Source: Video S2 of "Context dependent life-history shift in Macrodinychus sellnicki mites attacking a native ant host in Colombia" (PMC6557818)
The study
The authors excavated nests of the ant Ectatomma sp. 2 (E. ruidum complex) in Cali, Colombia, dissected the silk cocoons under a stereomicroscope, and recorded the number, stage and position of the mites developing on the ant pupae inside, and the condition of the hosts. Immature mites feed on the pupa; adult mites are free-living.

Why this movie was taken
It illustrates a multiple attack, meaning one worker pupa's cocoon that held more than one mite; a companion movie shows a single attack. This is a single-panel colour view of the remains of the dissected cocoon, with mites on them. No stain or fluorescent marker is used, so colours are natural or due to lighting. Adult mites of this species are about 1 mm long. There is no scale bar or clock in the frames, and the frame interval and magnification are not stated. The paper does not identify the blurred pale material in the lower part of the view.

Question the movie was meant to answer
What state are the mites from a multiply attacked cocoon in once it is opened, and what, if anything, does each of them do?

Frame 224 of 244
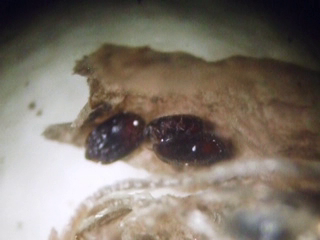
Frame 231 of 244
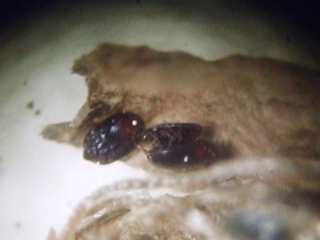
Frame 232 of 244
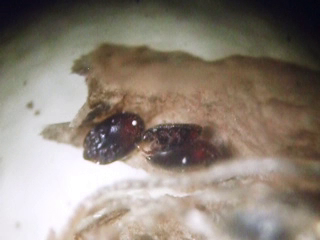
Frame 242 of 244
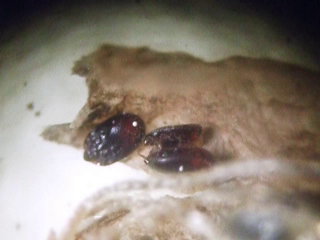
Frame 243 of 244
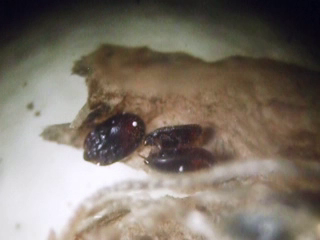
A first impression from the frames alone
The two mites end roughly parallel, front ends together and undersides turned toward each other, a possible pairing or mating posture. Seen: after repeated mounts, the walker's broad back turns outward while the middle mite's shield rim turns to the cocoon wall and its leg-bearing face is exposed beside the walker. By frames 230-242 the pale appendages of the pair lie at the same end, so the bodies appear nearly venter-to-venter and aligned head to head. Established: face-to-face underside mating is described in other uropodine mites. Inference: the returns to one neighbour (89, 122, about 205) and this final geometry could be an attempt to pair inside the natal cocoon, which multiple attack would make possible. The notes treat the neighbour mainly as an obstacle and do not discuss this alignment. Against it: sexes are unknown, the walker may simply have rolled its neighbour over, and it eases off by frame 242. No genital contact is visible.

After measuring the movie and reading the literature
Newly adult mite clambers onto an upturned cocoon-mate
In one opened ant cocoon, the only walking mite climbs on and tips a motionless neighbour that probably already lay belly-up, so the two end side by side with undersides roughly facing, which more likely reflects clambering than mating.

The tests that would decide whether this is mating (sexing the mites, a side view, stored sperm, control partners) cannot be run on this film. What follows is one pair of mites in one opened cocoon.

Three adult mites lie on the silk and only one, the walker, moves by itself. The candidate says that the walker and its middle neighbour end parallel, front ends together and undersides facing, perhaps as a mating posture.

The final geometry is there. In frames 230-244 the bodies lie side by side, with pale appendages at the shared left end and red translucent rears at the right. The middle mite's leg side is next to the walker, whose smooth back is nearly edge-on. Between about frames 216 and 231 both move down the picture together by 12-15 pixels, while the left mite stays unchanged, so this is not camera motion. Brightness steps at 193, 232 and 243 are whole-field.

How the posture came about needs correcting. Both still mites carry dense bright bumps on the front half from the start (1.84 and 1.23 spots per 100 square pixels, against 0.38-0.49 on the walker's back), where the paper's figures place the ventral legs. I infer that both lay belly-up, or nearly so, all along. The walker then did not turn its neighbour's underside towards itself; it climbed on an exposed underside and tipped it further. The neighbour does not move detectably when untouched and otherwise rocks in step with the left mite. An apparent 2-pixel shift in a check proved to be a registration error. Movement of its own during contact remains untested, because the walker covers it.

I therefore favour clambering, with the neighbour as a passive foothold (about 75%); cause and grip are inferred. The caption also says one mite is trying to escape. Mating is not excluded: adults of both sexes came from these cocoons, and the walker meets the same neighbour in about three bouts. But none of the three mites is sexed, no genital contact is visible, and no other partner was in reach. I give it about 8-10%. The companion film has no pair.

All five figures and Fig. S1 were viewed; neither they nor the text mention mounting, alignment or mating. Keyword passages of two other Macrodinychus papers gave none either. Venter-to-venter mating is documented in another mesostigmatid; for uropodines I could not check it. What is left as new is a small anecdote.

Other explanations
(a) Pairing or mating attempt. For: both sexes occur as adults in these cocoons overall (22 males, 16 females); repeated mounting; head-to-head, undersides roughly facing. Against: 0 of 3 mites sexed, no genital contact resolved, partner passive, and the geometry follows largely from the neighbour's starting posture. Mesostigmatid tocospermy uses the chelicera and the female genital opening; nothing like it is resolvable. About 10%.
(b) The walker tries to right itself or stop sliding, using the neighbour as a foothold: a variant of the best explanation that the film cannot separate.
(c) The neighbour is alive and also grips or rolls the walker. For: pale appendages of unknown owner between the front ends at 231-244; large change in its zone at 221-231. Against: no movement when untouched. About 12%.
(d) Camera or stage motion. Against: the left mite's image stays at 0.975-0.992 correlation over 3 frames in 233-242 while the pair moves. About 3%.

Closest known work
Nearest: PMC6557818 (source, opened) - same film, walker and two others reported as one mite trying to escape; what is left is only the description of mounting, tipping and parallel alignment in one pair. PMC8372888 (Megalolaelaps colossus, opened at keyword passages): venter-to-venter mating in another mesostigmatid; same nominal geometry, but a verified pair with a different sperm-transfer system. PMC4956750 (M. multispinosus) and PMC5639873 (M. derbyensis, M. hilpertae), opened at keyword passages: mobile or armoured adults, no pairing found in those passages. I recall older uropodid papers on underside-to-underside mating, but found no open one; that remains unchecked.

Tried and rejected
Tests the mating claim needs that cannot be run: sexing the mites, a side view of the contact, stored sperm in females, and live, dead or bead partners. Dark-mask segmentation merged mites and shadow; discarded. Lower-edge slopes and several lower-edge points jumped between features; discarded. A check registration shifts near frames 78-88 were wrong and are replaced by a check. Sexing by size rejected (9% difference, smaller than foreshortening). Leg ownership unresolved at 320x240, even enlarged 8x. Spot counts cover hand-drawn boxes and did not include the walker's front half (glare), so they support but do not prove the belly-up reading. Eight literature searches surfaced no paper on mating in Macrodinychus or uropodines; older, closed papers were out of reach.

